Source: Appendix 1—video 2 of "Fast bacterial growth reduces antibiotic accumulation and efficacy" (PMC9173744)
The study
The authors hold live bacteria in narrow side channels (about 1 µm wide, 20 µm long) of a microfluidic "mother machine", flow in antibiotics tagged with the small green fluorophore NBD, and measure the fluorescence of each cell over time.

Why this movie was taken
It compares two probes in one gram-positive species, Staphylococcus aureus (ATCC 25923). Top panel: vancomycin-NBD (cell wall target). Bottom panel: roxithromycin-NBD (intracellular ribosome target). Cells were first given growth medium (LB) for 2 h; each probe was then added at t=0 at 46 µg/mL, by the methods in M9 minimal medium at 37 °C, supplied from a main chamber joined to the side channels. Brighter NBD signal means more probe; probe in the medium also gives background. Bright-field and fluorescence images were taken about every 5 min. The first and last frames look like bright-field; how fluorescence is shown in between is unsure. Printed clocks run from 0 to 5712 s (top) and 5603 s (bottom). Scale bars 5 µm.

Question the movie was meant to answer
When, how strongly and how evenly does each probe build up in individual S. aureus cells?

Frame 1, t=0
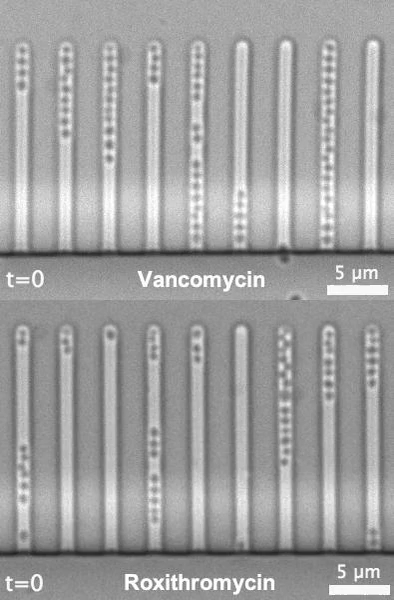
These are *Staphylococcus aureus* cocci, round gram-positive cells with one membrane wrapped in a thick, porous peptidoglycan wall and no outer membrane. They build new wall mainly at the division septum while ribosomes supply protein. Each side channel is closed at its far end, so nutrients and drug must diffuse in from the main channel at its mouth.

The two probes test different routes. Vancomycin binds D-Ala-D-Ala ends on lipid II and on uncrosslinked wall peptides, so it can reach its target without crossing the membrane. Roxithromycin must cross the membrane to reach the exit tunnel of the large ribosomal subunit. Vancomycin might therefore label cells sooner, though its larger size, the number of binding sites, and roxithromycin efflux could each alter that.

At t=0 the cells have had 2 h in LB and are probably growing, which a single frame cannot prove. They sit as dark cocci in bright-field, from one cell at a closed end to files nearly filling a channel; some files are zigzagged, and some cells lie in touching pairs that may be recent divisions. This contrast reports cell bodies, not NBD, so it gives the starting positions but no uptake. The channels without cells can later show how much signal comes from the medium alone.

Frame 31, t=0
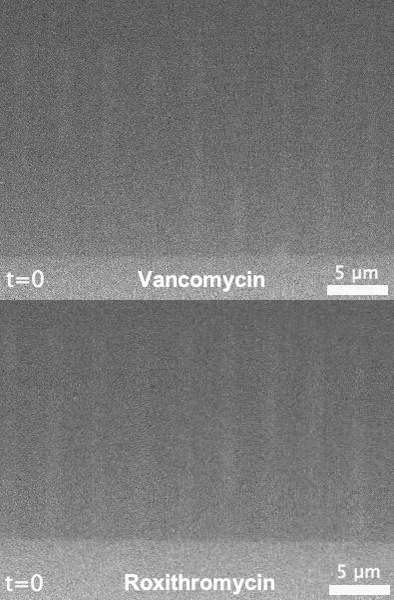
At the start of dosing, the cells hold no clear NBD signal in either panel. The view has switched from bright-field to fluorescence with the clock still at t=0, so the cocci are presumably still there but almost dark in this channel; without signal, their positions cannot be checked. This is the baseline against which uptake can be judged.

The main channel is already brighter than the side-channel region in both panels, most clearly with roxithromycin. That fits probe beginning to arrive in the medium, but residual LB, which is itself fluorescent, or the deeper layer of fluid there could also explain it.

With vancomycin, faint streaks roughly match some occupied channels, including the short file near one mouth. These could be cell autofluorescence or the first drug binding to exposed D-Ala-D-Ala, and they are too close to noise to decide. The roxithromycin streaks do not single out cells, so they show no uptake yet.

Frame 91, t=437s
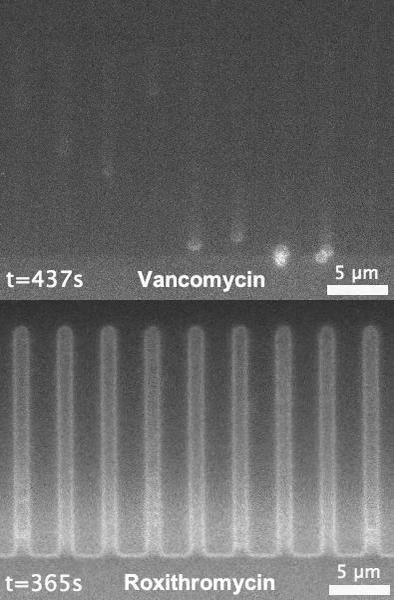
Vancomycin-NBD now binds *S. aureus*, but unevenly. At 268 s no cell stood out; by 437 s cocci at the channel mouths are bright, most strongly two clusters facing the main channel, while a few cells deeper inside are only faint. Each lit spot is probably the outermost cell of its file. A likely cause is that its wall, dense in D-Ala-D-Ala sites, captures drug faster than diffusion resupplies it, shielding the cells behind. Cell-to-cell differences in exposed sites could add to this. The initial lag probably includes drug travel to the chip.

Roxithromycin-NBD had already filled the side channels to their closed ends by 194 s and changed little by 365 s. All nine channels glow similarly along their edges, suggesting probe in medium and adsorbed to the walls. Within the best-filled channels, however, faint patches already stand a few per cent above the empty channel, most clearly in a file and a pair near two mouths. They were absent at t=0, so a little probe has probably associated with these cells, in the membrane or envelope or inside, well short of strong accumulation.

The faint vancomycin streaks at t=0 were probably background or autofluorescence, since no labelling followed by 268 s.

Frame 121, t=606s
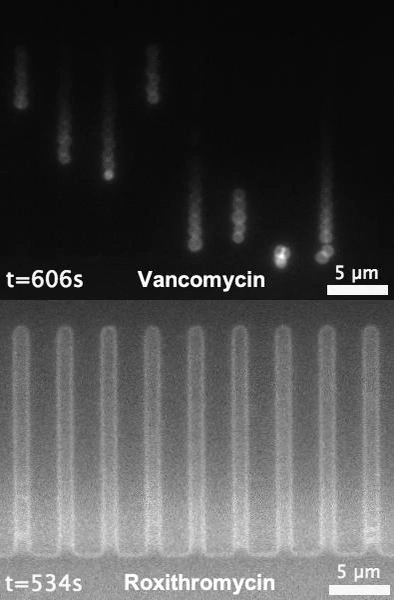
Vancomycin-NBD labelling now reaches further into the *S. aureus* files, from each outermost cell toward the closed end. At 437 s mostly the leading cells were lit; by 606 s rows of cocci are visible in seven channels, usually brightest at the leading cell and fading behind it, besides the cluster at another mouth. The cells have brightened enough that the medium now looks black, probably because the display was rescaled.

Shielding by neighbours gains support: leading cells near the closed ends are bright, while positions equally deep in long files are dim. Place in the queue therefore seems to matter more than distance from the main channel. The mouth cluster remains brightest, perhaps through earlier exposure, overlapping cells or septal binding.

Four files packed against closed ends now reach 1.2–1.8 µm further toward their mouths than in bright-field at t=0, so these cells probably kept growing until drug arrived, although repacking or an earlier bright-field exposure could contribute. Other files kept their length.

Roxithromycin-NBD still shows only the same faint excess over some occupied stretches by 534 s; most of its signal remains probe in the medium or on channel walls.

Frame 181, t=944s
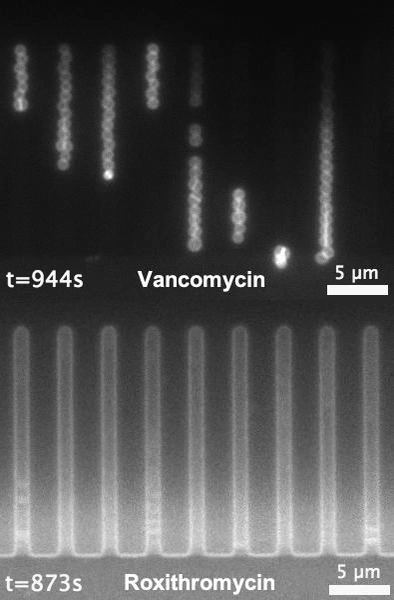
The vancomycin-NBD front moves inward through the *S. aureus* files. Short files are now lit to their last cell, while the two longest still fade toward the closed end. Several leading cells no longer outshine those behind them, suggesting that their accessible D-Ala-D-Ala sites are filling and more drug passes inward. This supports capture by outer cells as the cause of the delay, though restricted diffusion past tightly packed cocci could contribute.

Some cocci now show a bright line across the middle as well as a rim, probably a septum, where lipid II and uncrosslinked peptides are abundant; two walls seen edge-on would also look bright. In other work vancomycin-NBD labels *S. aureus* septa more strongly than the side wall (PMC10102067). Two files push about 0.4 µm further toward their mouths by 775 s and then stop. That could be the last growth before the drug halts wall synthesis, or repacking; either way it is too small to explain the spread of signal.

Roxithromycin-NBD banding near the mouths of three channels becomes easier to see, so some of these cells are probably beginning to accumulate probe, though adsorbed probe is not excluded.

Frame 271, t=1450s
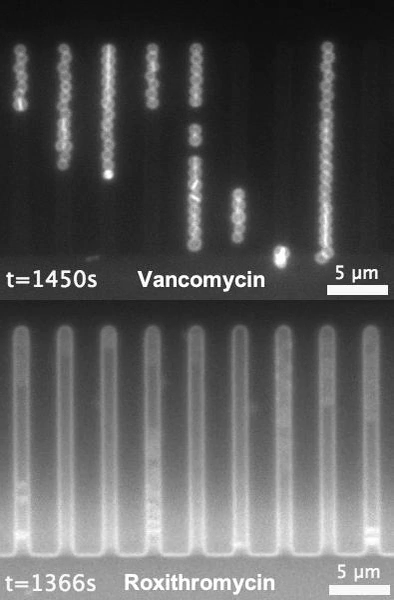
Vancomycin-NBD has now reached every visible *S. aureus* cell, and outer-wall labelling is levelling off. In the two longest files the deepest cocci were still dim at 1113 s but nearly matched their neighbours by 1282 s, with little change since. Late-served cells catching up supports a supply delay, with outer cells' sites filling first, over an inherent lack of binding sites in deep cells.

Remaining differences are increasingly within cells: bright bars stand out against the rims in several cocci, probably septa rich in lipid II and uncrosslinked peptides, although doubled walls seen edge-on would contribute. The files no longer lengthen or rearrange; vancomycin's block of wall synthesis or the M9 medium could explain that.

Roxithromycin-NBD bands near three mouths strengthen, and by 1213 s stepped brighter segments appear at several closed ends. Probably these are cell files slowly exceeding the medium signal, with unequal uptake, but the contrast is too weak to exclude adsorption or to place probe on ribosomes. In one channel the segment reaches about 5 µm from the closed end, where bright-field at t=0 showed only a cell pair, and the mid-channel group there is reduced to two bands. Some of those cells have therefore probably moved inward.

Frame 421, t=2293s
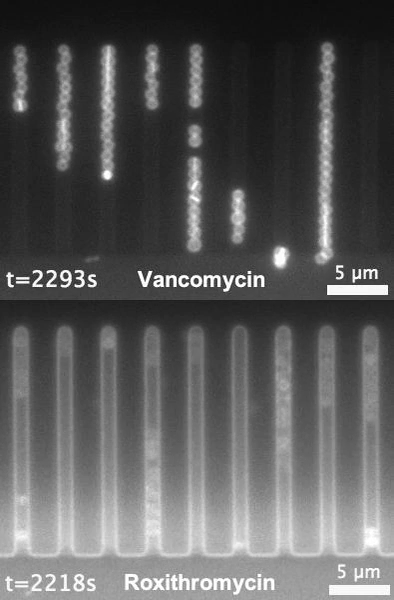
Vancomycin-NBD labelling of *S. aureus* has plateaued: over 14 min the rims and cross-bars hold nearly steady in brightness, while the medium signal still creeps up, so the accessible D-Ala-D-Ala sites are probably close to saturated. The cross-bars also keep their position and orientation, and no cell splits along one. If they are septa, division is stalled, consistent with vancomycin blocking wall synthesis, although nutrient limitation in M9 could do the same.

Roxithromycin-NBD now marks discrete, coccus-sized bodies, some deep in the channels, where earlier only blurred segments showed. This strengthens the case for cell-associated probe over adsorption to channel walls, though a small focus change may sharpen them. Neighbours in the same file differ, and some deep bodies stand out while many nearer the mouths do not, so unequal entry, retention or efflux seems likelier than limited supply.

One body moves: between 2048 and 2218 s a mid-channel band disappears as the file at the closed end of the same channel gains a body of similar brightness about 8 µm further in. *S. aureus* has no flagella, so diffusion or a small flow probably carried the cell. This argues that the bands are cells, since adsorbed probe would stay put. Ribosome binding remains unresolved.

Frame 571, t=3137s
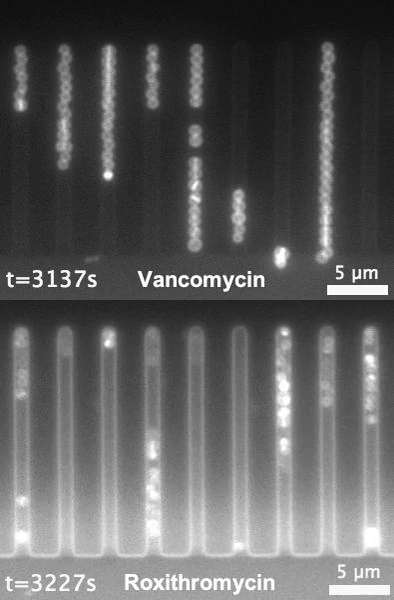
Roxithromycin-NBD accumulation in *S. aureus* now becomes unmistakable. One deep coccus stood out first, neighbours followed by 2731 s, and by 3227 s many cells shine far above the medium. The step after 2901 s looks sharper than it is: cells and medium together dimmed by about a sixth and then recovered, and these two images are 326 s apart rather than about 170 s. Relative to the medium, most bright cells climb progressively from before 2600 s, although one cell at a closed end does brighten abruptly. The probe had filled the channels by 194 s, so the slow step probably lies at the cell, in membrane crossing, efflux or retention.

The brightest cells look filled rather than rimmed as with vancomycin. The first one seemed ring-like before filling, suggesting envelope then interior, though this nears the resolution limit. That fits ribosome binding: in other work on this strain almost 90% of a roxithromycin-NBD probe was in the intracellular fraction (PMC8341779). Membrane partitioning is not excluded here, because NBD brightens in nonpolar surroundings. The rise could reflect overwhelmed efflux or a leakier membrane. Bright and dim cells coexist in the same files, so uptake is staggered between individuals.

Vancomycin-NBD labelling is unchanged, and its plateau holds.

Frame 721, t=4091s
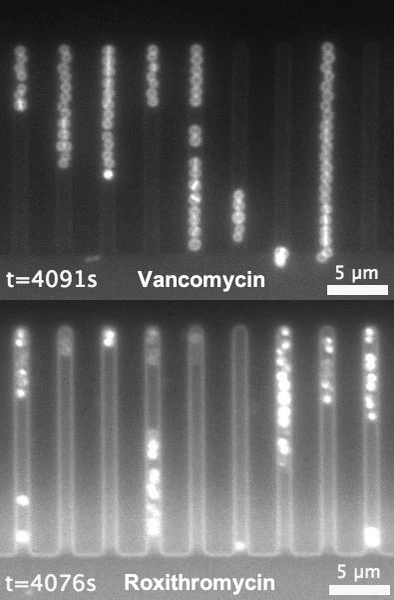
Roxithromycin-NBD accumulation now spreads through most visible *S. aureus* cells, one cell or pair at a time. At 3227 s several cocci in the outermost channels were barely above the medium; by 4076 s many of them are bright, including a deep pair that lights after 3400 s. In one file both ends brighten while the middle stays dim, so uptake follows neither depth nor queue order, unlike early vancomycin binding. The medium signal hardly changes, which again points to the cell as the slow step, probably entry, efflux or retention. Touching pairs often brighten together, perhaps sisters sharing a physiological state. The stepped closed-end segments are now faintly mottled, suggesting slow accumulators. The earliest cells saturate the display, so whether they have plateaued is hidden.

Vancomycin-NBD brightness holds. Between 3642 and 3923 s, however, two files become more clearly beaded with small gaps, which could reflect slight repacking, cell shrinkage or refocusing. No file lengthens.

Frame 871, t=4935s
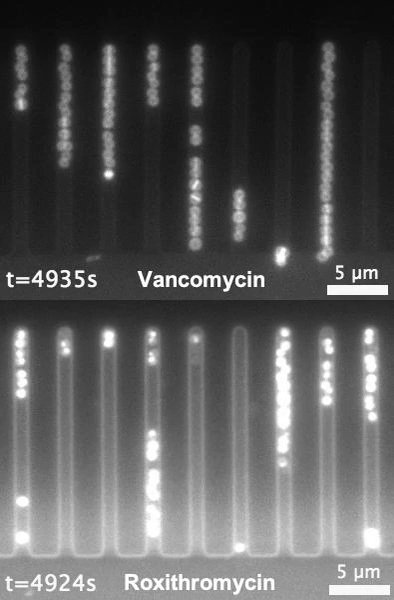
Roxithromycin-NBD now reaches the late accumulators, so nearly every clearly visible *S. aureus* cell has taken up probe. The stepped closed-end segments resolve into bright cocci, supporting cell files rather than adsorbed probe. Between 4246 and 4924 s the dim middle cells of two outer files brighten to match their neighbours, and other deep cells follow. One coccus is only now emerging, beside a segment that is still faint. Because the medium signal is steady, cells exposed to similar drug differ in onset by more than half an hour, perhaps through differing efflux, envelope permeability or retention.

Several late cells begin as small spots within wider haze, and gaps between them darken as they brighten. The probe may concentrate inside or the cells may contract, but optical resolution cannot distinguish these.

Vancomycin-NBD retains its rim and cross-bar pattern without division. Its slight dimming, shared by the medium, could reflect illumination or supply rather than unbinding.

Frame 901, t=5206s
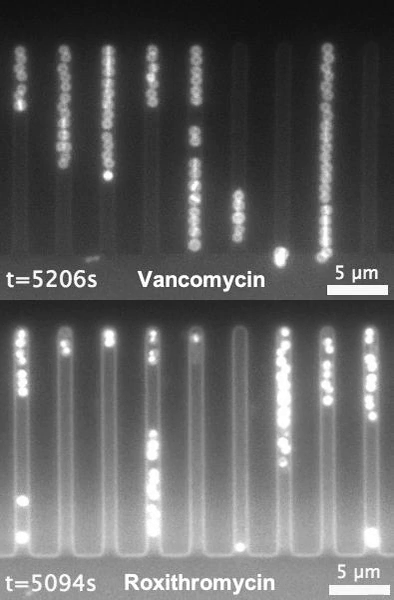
Vancomycin-NBD is at its final distribution in *S. aureus*, whereas the last roxithromycin-NBD accumulators are still loading. With roxithromycin, almost the same set of cells is bright at 5094 s as at 4924 s, but the late cells in several channels keep gaining on the medium. The late coccus near one closed end remains a small spot beside its faint segment, even though the medium has carried probe for over 80 min. This again places the delay at the cell, probably in entry, efflux or retention. Display saturation still hides any further rise in the early cells.

Vancomycin-NBD keeps its rims and cross-bars, with no division or file growth. Cells and medium brighten together by roughly a quarter, reversing the earlier dimming, which makes illumination or supply a better explanation than unbinding. One coccus in a short deep file now outshines its neighbours by about a quarter, having matched them until recently. Because the change singles out one cell, a focus shift is a poor explanation unless that cell turned; drug entering through a damaged membrane, or a septum coming into view, could do this.

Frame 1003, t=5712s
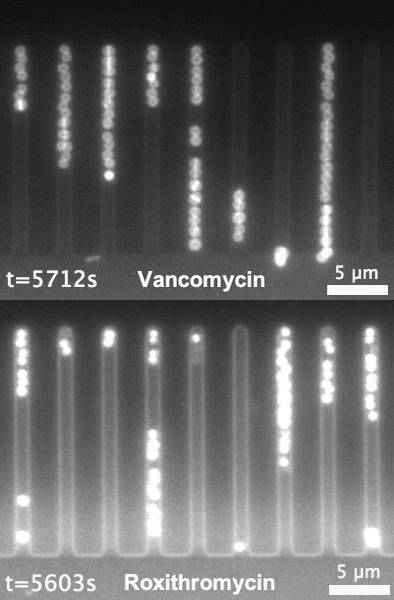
Roxithromycin-NBD is still loading the last *S. aureus* accumulators. The late coccus near one closed end grows from a small spot into a bright, filled body between 5094 and 5603 s, and the outermost cell of the longest file fills in similarly. The medium stays steady, so these cells probably reach the point where entry outpaces efflux, or where retention begins, long after their neighbours. Faint segments beside bright cells remain in a few channels after about 90 min of exposure. If they are cells, they are persistent low accumulators; bright-field could test that.

Vancomycin-NBD holds its plateau, with rims and cross-bars keeping their orientation and no file growth. The coccus that began to outshine its neighbours in a short deep file stays bright, at nearly 1.4 times their level, so this is a lasting change in one cell rather than a focus flicker. Drug entering through a damaged membrane could explain it, as could a septum turned toward the viewer. The filled outermost coccus of another file differs, because it has been bright since early labelling; a face-on septum or more exposed sites may suit it better than late damage.

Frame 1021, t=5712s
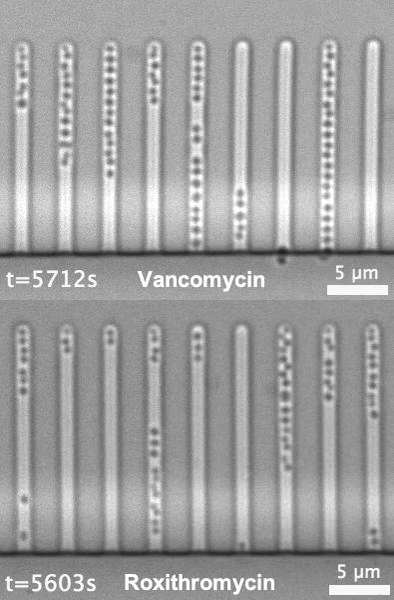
No time passes here: the view returns to bright-field, where contrast reports cell bodies rather than probe, and it settles a point left open. Persistent low roxithromycin accumulators are real *S. aureus* cells. In the channel with a single bright coccus near its closed end, bright-field shows three cocci, as it did at t=0, two of them where NBD showed only a faint segment. They sit nearer the mouth than their loaded neighbour and share its medium, so supply cannot explain their low signal. Stronger efflux, a less permeable envelope or poorer retention probably can, though bright-field cannot tell whether they are alive, dormant or dead.

Comparison with t=0 also shows that four vancomycin files at closed ends are about 1–2 µm longer, as is one roxithromycin file, by more than 2 µm, so some cells grew or repacked early in the experiment. In another roxithromycin channel most of a mid-channel group now lies at the closed end.

In the vancomycin panel, the visible cocci match labelled ones, so labelling is essentially complete. The filled outermost cell keeps a dark, rounded body like its neighbours, which argues against gross lysis but not against a leaky membrane. Most cells in both panels still look like compact cocci, so neither probe has caused widespread lysis; subtler damage or growth arrest would not show here.

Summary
*S. aureus* takes up these two drugs by different routes. Vancomycin-NBD probably binds D-Ala-D-Ala in the porous wall, without crossing the membrane. It lit cells at the channel mouths by 437 s, moved inward through the files at 606–944 s, and reached the deepest visible cells by about 1282 s. It then held as rims and cross-bars, the bars probably septa, until 5712 s. One coccus became a lasting exception after 4935 s, rising to nearly 1.4 times its neighbours.

Roxithromycin-NBD must cross the membrane to reach ribosomes. It filled the channels by 194 s, when occupied stretches exceeded the medium only faintly. Distinct cocci emerged by 2218 s, many were bright by 3227 s and most by 4076 s, and stragglers were still loading at 5603 s. Allowing for a passing dimming near 2900 s, most cells climbed progressively rather than in one jump. The slow step is therefore probably entry, efflux or retention.

Comparing the bright-field frames shows early growth or repacking: four vancomycin files at closed ends lengthened by 1–2 µm, and none did after about 775 s. In one roxithromycin channel, most of a mid-channel group moved to the closed end early, and another cell joined it between 2048 and 2218 s.

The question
The movie answers it partly: clearly for timing and evenness, weakly for strength. Vancomycin labels within minutes (437–1282 s). Its early unevenness follows position in the file (606 s) and largely disappears by the plateau (2293 s). Roxithromycin loads later and cell by cell: about 55 cells that load reach a third of the medium level above background between about 2400 and 5300 s, half of them by about 3200 s, with no clear dependence on depth. Low accumulators are confirmed as cells in the final bright-field image.

Strength cannot be compared between probes, because the display appears rescaled, bright cells saturate, medium background differs, and NBD brightens in nonpolar surroundings. Background-corrected single-cell intensities are needed. Nor does the movie prove which molecules bind each probe.

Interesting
1. Four vancomycin files lengthen between t=0 and 606 s, two of them by a further 0.4 µm by 775 s, then all stop, and cross-bars hold their orientation afterwards without division. Growth may continue until drug binds, then septation stalls. Confidence is moderate: other files never lengthened, and repacking, an earlier bright-field exposure, or nutrient-poor M9 could also explain it. Test with drug-free M9 and a fluorescent D-amino acid marking new wall.

2. Outer cocci label before inner ones, including at equal channel depth. Dense wall sites may capture drug and briefly shield neighbours, as might happen in a cluster or biofilm. Confidence is fairly high for queue order, moderate for capture. Test by varying dose and file length, or by adding excess D-Ala-D-Ala peptide.

3. Touching neighbours load roxithromycin within about 170 s of each other (median), against about 650 s for other cells in the same channel, while faint cells persist beside bright ones. Sisters may inherit similar efflux, permeability or growth state, though overlapping glow between touching cells also makes them look alike. Confidence is high for heterogeneity, low for inheritance. Test by tracking lineages before dosing, with efflux inhibition, ribosome and viability reporters, and an NBD-only control.

